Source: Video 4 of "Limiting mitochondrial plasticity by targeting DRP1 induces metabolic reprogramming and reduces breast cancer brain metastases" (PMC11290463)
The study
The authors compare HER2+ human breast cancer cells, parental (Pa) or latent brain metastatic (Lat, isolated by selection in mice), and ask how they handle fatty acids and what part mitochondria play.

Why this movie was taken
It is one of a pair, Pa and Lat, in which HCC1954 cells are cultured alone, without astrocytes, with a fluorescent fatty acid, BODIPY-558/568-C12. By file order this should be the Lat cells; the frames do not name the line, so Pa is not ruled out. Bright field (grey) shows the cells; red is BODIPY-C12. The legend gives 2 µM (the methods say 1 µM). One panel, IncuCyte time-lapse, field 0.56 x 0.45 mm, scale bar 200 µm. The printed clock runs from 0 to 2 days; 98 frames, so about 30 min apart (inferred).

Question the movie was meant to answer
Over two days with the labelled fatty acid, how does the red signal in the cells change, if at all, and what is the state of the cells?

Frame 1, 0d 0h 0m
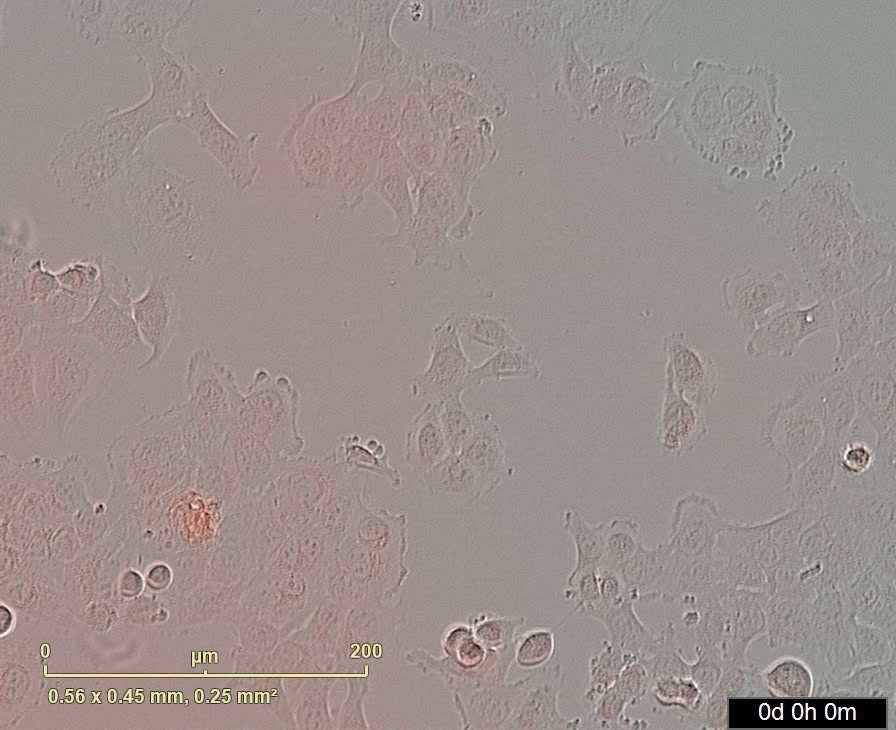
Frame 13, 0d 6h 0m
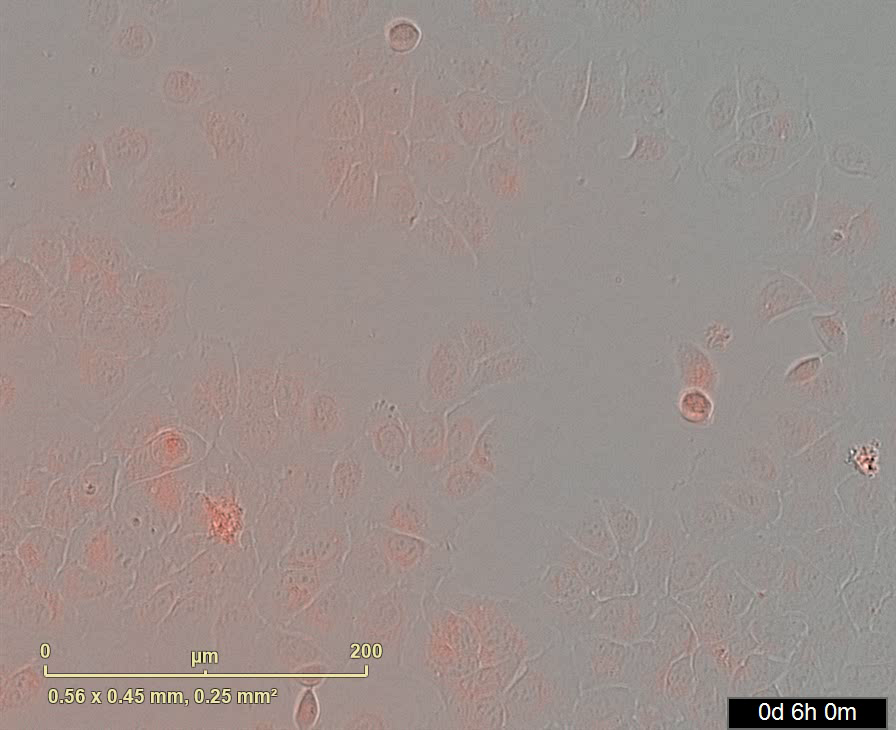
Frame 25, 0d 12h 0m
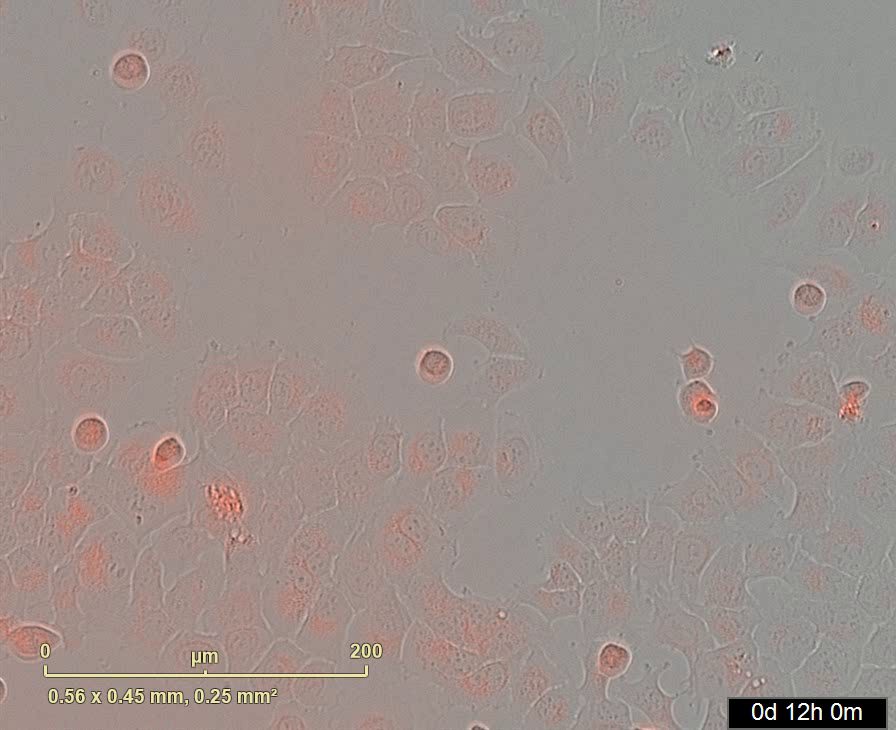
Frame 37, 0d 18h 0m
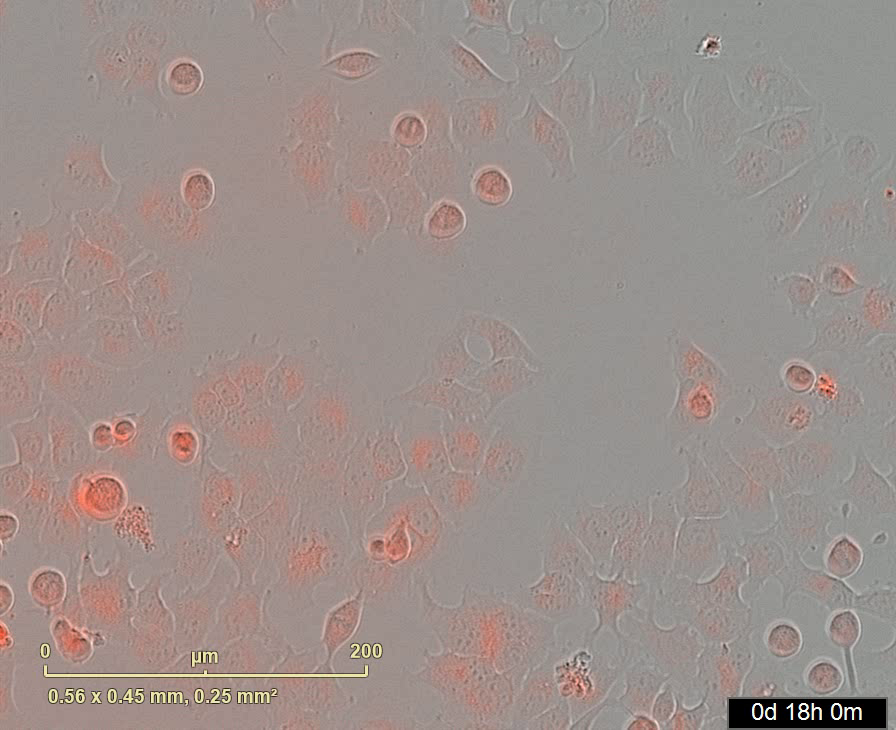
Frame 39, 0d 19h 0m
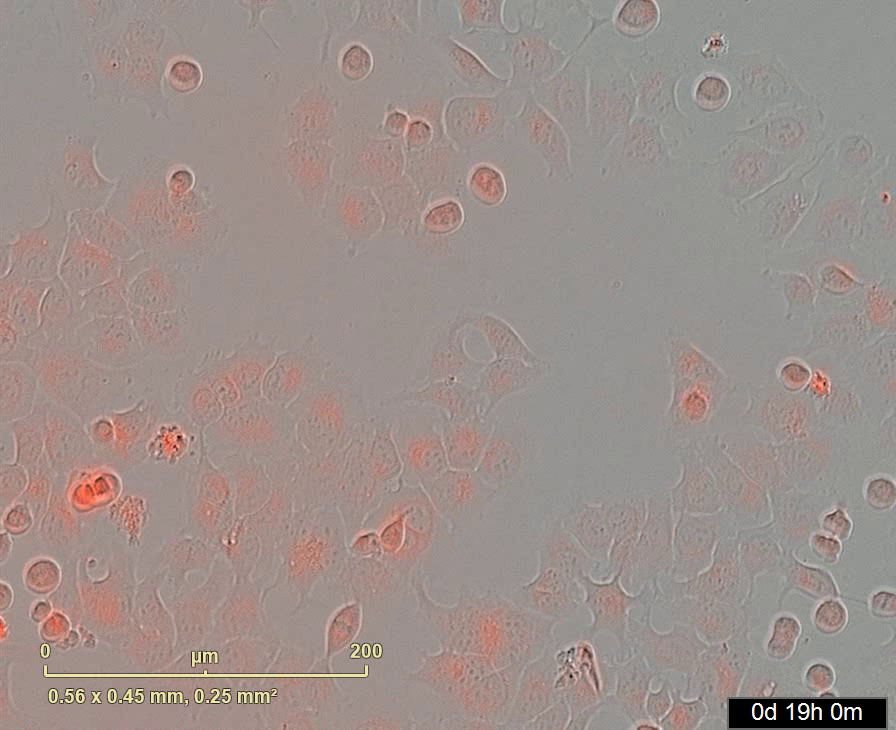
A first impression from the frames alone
Dead fragments keep gaining BODIPY-C12 after the cell has broken up. Seen: the dark cell at right is essentially unlabelled at 0 h and fragmented by 2:30, yet its fragments become among the brightest objects by 9:30-10:30. The left-hand cluster also looks redder well after its cells blebbed. Compaction cannot easily explain a gain in debris that is already fragmented. Inference: exposed membranes absorb the lipophilic dye passively. A whole-field red measurement would then partly report death rather than fatty acid uptake, which matters for any Pa versus Lat comparison.

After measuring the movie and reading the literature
Some dead cell fragments keep gaining fluorescent fat
In one movie a cancer cell that had already broken up kept getting brighter with a fluorescent fatty acid for many hours, and most fragment piles in the companion movie did too, but fragments of cells that were already bright when they died stayed about level.

The deciding tests are missing: there is no raw red channel, no viability dye and no cells killed before the dye was added. What follows is what the overlay can show.

Half of the reader's observation holds. At the right of the field a round dark cell fragments by 1.5 h, little labelled, and its whole-cluster red then climbs. In a tight circle the signal rises 2.3-fold and nears a plateau by about 14 h. The surrounding background is mostly above the display floor, so neither shrinkage nor threshold crossing is an easy explanation, although fine contrast also changes.

The other half fails. The left-hand cluster steps up as its cells break apart, 190k to 268k between frames 73 and 76, and is then flat to the end, 250k. Its redder look is better explained by already loaded cells rounding, thickening and breaking up.

I then picked debris on the blue channel and counted. In this movie 5 of 10 tracks rise by more than 10%, and one of those is unreliable; spread cells rise at 42% of control positions. Four tracks of red debris on the left are flat or falling. In the companion movie 14 of 15 tracks rise, against 36% of spread-cell positions, but several tracks sample one pile and most lie on a clipped background. Long-lived textured tiles rise in both movies, short-lived ones hardly do.

The simplest reading, formed after seeing these data, is that remnants which die poorly labelled go on filling with dye, while remnants of loaded cells do not gain much. Passive absorption through exposed membranes is plausible but unseen: many clear blebs remain unlabelled beside red cores, and residual uptake is not excluded.

The warning about whole-field red has some force. Textured objects carry up to 58% of above-threshold red at 48 h here and 79% in the companion. These are upper estimates, and much of the red may have been acquired before death, so they measure location, not post-death uptake. The paper's latent cells show more signal and less death than parental cells, so counting debris would probably work against its difference rather than create it. That is inference; the passages read do not describe the analysis mask.

The paper prints stills with red debris but, in what I read, does not analyse it; Supplementary Figs 1-3 concern other assays. Apoptotic bodies binding a lipophilic dye are a known confounder in sperm. What remains new is one clean time course and a weaker repeat.

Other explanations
1. Compaction or thickening of label already present: fits the left cluster's step at break-up followed by a flat line. Poor fit to the right corpse's whole-cluster integral; about 10% there.
2. Display floor: dim label crossing a clipped threshold as pieces gather. Could account for much of Video 3 (background -2 in most tracks), about 35% as its main cause; about 5-10% for the right corpse.
3. Debris joining, or neighbours in the circle: likely contributor to the bottom pile and to the right corpse after frame 29; less likely before frame 23, when the corpse is isolated in most frames.
4. Focus or settling: fine contrast of the right corpse falls 13.5 to about 9 while red rises, so focus or shape changed; about 10%.
5. Residual uptake or esterification by a dying remnant, or dye passed from other dying cells: not excluded, about 25%.
6. Gain drift: unlikely; cell-free background falls with time.

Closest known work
PMC8529777 (opened), nearest: apoptotic bodies that bind the lipophilic dye merocyanine 540 confound flow-cytometric sperm assays. Same: dead remnants binding a lipophilic dye distort a readout. Different: dye, cells, no time-lapse, no fatty-acid uptake.
PMC11290463 (opened): source; shows red debris, no per-corpse analysis found.
PMC4849650 (opened): BODIPY-C12 in living placenta, fields chosen for excluding a dead-cell stain; post-death gain not found in passages read.
PMC5699187 (abstract only): contaminants confound vesicle-uptake studies with lipophilic dyes.
Left as new: one clean per-corpse time course with BODIPY-C12 plus a less secure repeat in Video 3. Searches found no such time-lapse; that lipophilic dyes bind dead cells is, to my knowledge, a common caution.

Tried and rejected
Unregistered ROIs (jitter). Tracks P3 (leaves the field) and P4 (jumps pieces). The ROI called L-cluster in a check was not the reader's large cluster; its rise is superseded by a check. L-small rose 39k to 60k while still breaking up, then stayed flat. P1 in Video 3 was flat at 31-35k for frames 60-81 before reaching 43k. Rounded cells as live control mix with debris after about frame 55. The textured mask also catches rounded cells and edges (53% of red at frame 1), so its fractions are upper estimates. First montage was mostly not debris and was not used. The spread-cell control uses fixed positions, so cell movement lowers its rises.

